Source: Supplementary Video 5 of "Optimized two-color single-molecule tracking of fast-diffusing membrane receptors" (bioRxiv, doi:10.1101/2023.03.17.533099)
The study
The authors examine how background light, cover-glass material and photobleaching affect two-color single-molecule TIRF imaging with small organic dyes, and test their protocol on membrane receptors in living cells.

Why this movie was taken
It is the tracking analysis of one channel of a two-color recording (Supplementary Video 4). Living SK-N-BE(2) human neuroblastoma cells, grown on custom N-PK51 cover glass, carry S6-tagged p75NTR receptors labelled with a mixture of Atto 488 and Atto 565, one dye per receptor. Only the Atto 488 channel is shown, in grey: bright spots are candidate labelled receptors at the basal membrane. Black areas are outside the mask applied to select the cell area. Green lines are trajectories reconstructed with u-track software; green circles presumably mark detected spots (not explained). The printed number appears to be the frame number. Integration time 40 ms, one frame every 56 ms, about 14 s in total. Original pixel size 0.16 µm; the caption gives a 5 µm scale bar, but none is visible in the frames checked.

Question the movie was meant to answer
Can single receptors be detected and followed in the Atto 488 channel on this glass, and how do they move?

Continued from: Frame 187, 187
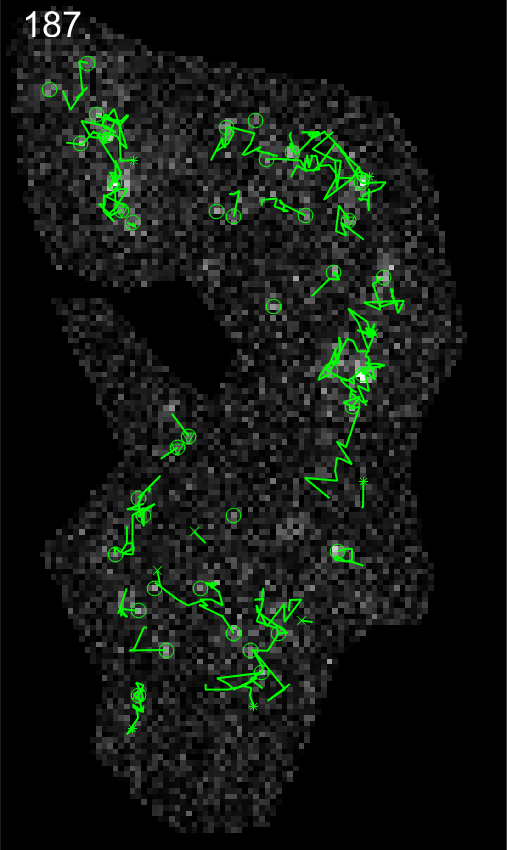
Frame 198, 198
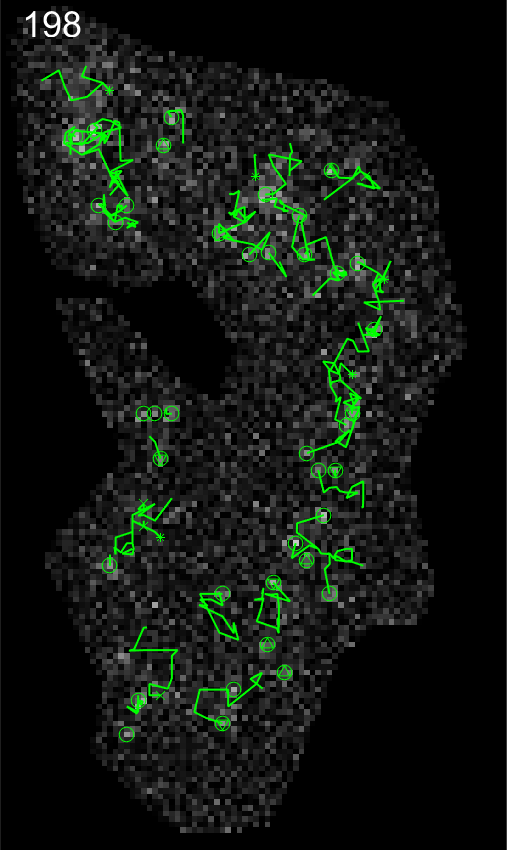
The p75NTR gathering along the right edge above the waist breaks up over these 0.6 s. Its light stays strong and shifts about 1 µm inward by frames 193 to 194, then is gone by frame 196. An ending that abrupt fits a vesicle or fold leaving the TIRF layer, or rapid dispersal. Light brightens about 3 µm higher at frame 196, too far for motor-driven transport in about 0.1 s, so it is probably separate material. A knotted site between these places stays occupied, so that hold does not depend on the gathering.

Beside the dark gap, the same fixed spot is detected in every frame from 189 to 198, about 11 s after the movie began. Neither its place nor its brightness has changed, which fits one firmly held receptor or dye stuck to the glass better than a succession of visitors.

In the upper lobe, a receptor appears abruptly at frame 191 and remains within about half a micrometre while dimming, perhaps newly arrived or emerging from a dark state. About 38 detections remain, again no clear bleaching.

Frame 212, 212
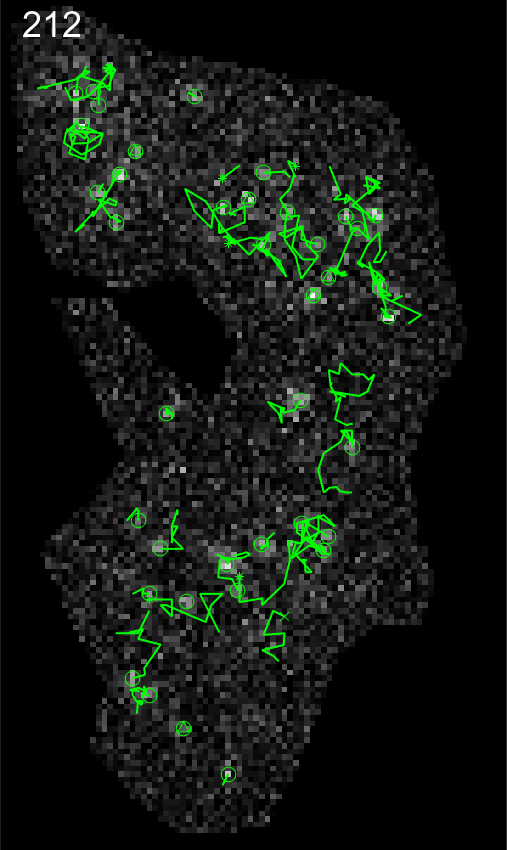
New holds form in the p75NTR population over these 0.8 s as an old one ends. The knotted site on the right edge above the waist goes dark between frames 199 and 200. It had been lit at the same place since the start of the movie, about 11 s, and a loss within one frame fits bleaching of a dye or an abrupt departure better than slow fading.

On the right-hand side of the waist, a bright spot appears by frame 200 and mostly stays within half a micrometre to frame 212, so a slowed receptor, a small group or a vesicle near the glass is probably held there. In the lower middle, by contrast, a bright spot wanders about 1 µm between frames 205 and 212, more like loose confinement. At the lower left, a bright spot stays within roughly half a micrometre for most of the interval, brightest from about frame 202 to 211. The receptor beside the dark gap stays within a pixel or two throughout.

Just below the waist on the right, a tangle grows, but straight links leading away probably inflate it. About 39 detections remain, unchanged.

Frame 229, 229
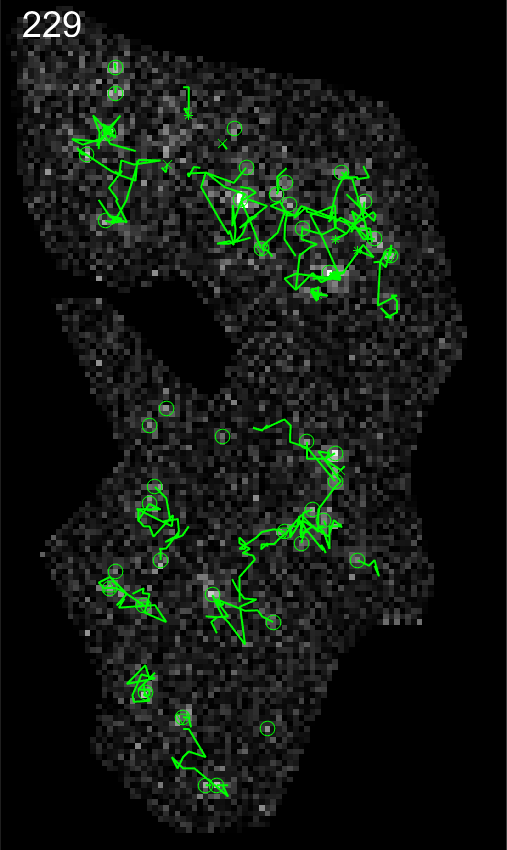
In the p75NTR population, mobility again changes over about 0.95 s. The bright lower-middle spot moves roughly 1 µm down by frame 218, then stays within about 0.6 µm, so my "loose confinement" reading fits less well than successive holds joined by a move, though receptors exchanging places could look the same. On the right-hand side of the waist, the bright receptor or group stays near its site to frame 221 and then drops to a faint remnant in one frame. The track drawn from it leads more than 1 µm to the lower right, but receptors were already detected there at frame 221, so this is a mislink; bleaching or departure from the illuminated layer explains the loss better than release.

The site beside the dark gap remains occupied within about a pixel, and a lower-left receptor stays within roughly half a micrometre. Nearby, light brightens from about frame 219, shows three detections at frame 223 and fades by frame 226, favouring chance crowding or a brief association. The compact upper-lobe tangle is gone by frame 215, through bleaching, release or missed detection.

The widening upper-lobe mesh contains long straight links, so it does not establish faster diffusion. About 41 detections remain.

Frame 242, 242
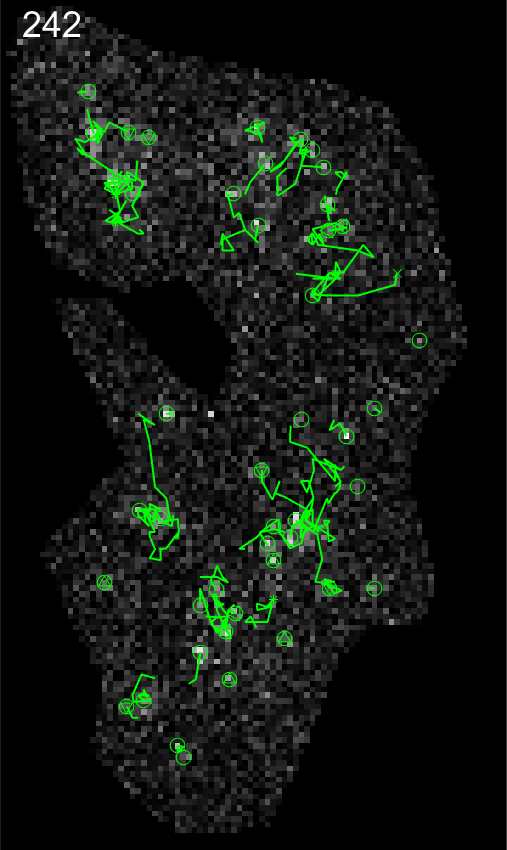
Several p75NTR receptors, or material carrying them, collect at the left of the upper lobe over these 0.7 s. Spread light and repeated detections from frame 233 build a knot about 1 µm wide, and another knot lies just below it. Local crowding or a vesicle near the glass would fit, but successive visitors could look the same. At the right of that lobe, bright light fades by frame 231 and the track mesh thins by frame 242, so much of its density was old path rather than receptors still there.

Holding elsewhere is uneven. One receptor at the lower left stays near its site throughout, whereas the bright lower-middle spot is gone by frame 231, so the second hold I proposed there ended quickly, by release, bleaching or missed detection. The spot beside the dark gap is missed at several frames, including 240, but its light stays at the same place throughout. A straight link of nearly 3 µm from near it to the tangle below is therefore false. About 43 detections remain, with no clear net loss.

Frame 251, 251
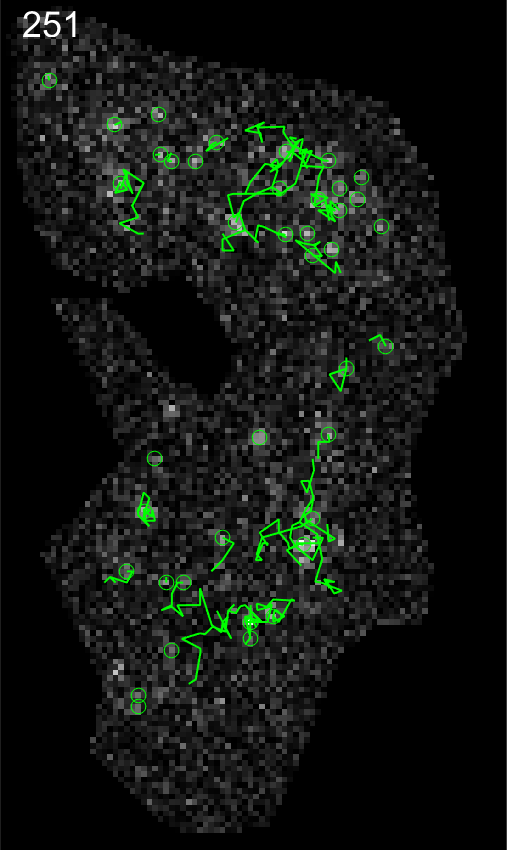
P75NTR receptors still mix holding, regrouping and movement at about 14 s, near the end of the recording. Just below the waist on the right, bright light persists throughout these 0.5 s, shifting about 1 µm between frames 249 and 251, which fits loosely held receptors or a mobile vesicle. At the left of the upper lobe, the dense knot lasts through frame 248, then thins to one detection and path, so that gathering was temporary.

At the right of that lobe, light brightens again and about six detections lie within roughly 2 µm by frame 251; I therefore dismissed its mesh too readily as old path. The lower-left receptor keeps its compact track after the long link toward the dark gap vanishes, supporting mislinking. At the gap-side site, light remains at frame 251 without a detection, so misses there do not mean release.

About 39 detections remain, against 45 initially. The cell's light above the bare-glass level is now about 17% lower than at the start, so some dye has bleached or some receptors have left the illuminated layer, which the fluctuating counts largely hide. Long paths still cannot be judged securely.

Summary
P75NTR receptors sit in the basal membrane, where lipid fluidity lets them diffuse and the cortical cytoskeleton, partners or endocytic sites could hold them. Only Atto 488-labelled molecules close to the glass are seen. About 45 candidates are detected at the start. Most draw irregular paths of 1 to 2 µm within about 1 s, while a few barely move, and this mixture lasts throughout. Over 0.1 to 0.3 s the mobile part spreads at roughly 0.5 µm²/s, close to the 0.7 µm²/s known for this receptor in these cells (PMC11082114). Most holds are short, but four sites stay fixed within about a pixel: beside the dark gap for all 14 s, on the right edge above the waist for about 11 s, in the lower middle from 3 to nearly 10 s, and at the lower tip for 5.5 s. Looser gatherings form and disperse: at the lower left near 5.5 and 9 s, in the upper lobe from 6.3 to beyond 8 s, and along the right edge from 9.5 to 11 s, where the light vanishes abruptly. At 14 s about 39 spots are detected and the cell's light above the glass level has fallen by about 17%, through bleaching or receptors leaving the illuminated layer. Straight, micrometre-long links in one frame often join different receptors, and lost tracks do not establish release.

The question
The movie answers it largely. Candidate receptors can be detected in the Atto 488 channel on this glass throughout 14 s, about 40 per frame (frames 1, 74, 140, 187 and 251), and many can be followed over several frames. Movement is mixed: most receptors diffuse at about the expected rate and a minority are held (frames 74 and 140). Following one molecule for long is less secure, because many spots barely exceed noise, even a steady spot is often missed, and crossing paths are mislinked (frames 164, 187 and 222). Two held spots drop sharply within one frame (frames 200 and 222), as a bleaching dye would, but single dyes are still not proven. Some fixed spots may not be receptors: the unmasked two-color recording of this cell shows equally fixed spots on bare glass beside it. Any benefit of N-PK51 cannot be judged from this movie alone.

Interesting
First, the spot beside the dark gap keeps the same place and brightness for all 14 s, though the software often misses it. It could be a firmly trapped receptor, but adsorbed dye, always visible around cells after this labelling (PMC7426934), fits at least as well. I am sure it is fixed, unsure of the cause. Imaging clathrin or actin, unlabelled cells and bare glass would test this.

Second, groups of four detections within 1 µm are no commoner than randomly shuffled detections predict, so most gatherings need no association. The upper-lobe group, with separately moving spots for over 1 s, and the lower-left patch near 9 s are the best candidates for shared confinement or a vesicle. Confidence in either is low. Two-color co-movement and a vesicle marker would separate them.

Third, the lower-tip receptor stays fixed for 5.5 s; then a second spot appears beside it, and a single spot wanders over 1 µm until about 6.6 s. The tip is mostly dark afterwards. Release or bleaching of the first receptor beside a newcomer could explain this. I am fairly sure of the sequence, not its cause. Brighter dyes and faster frames would help.

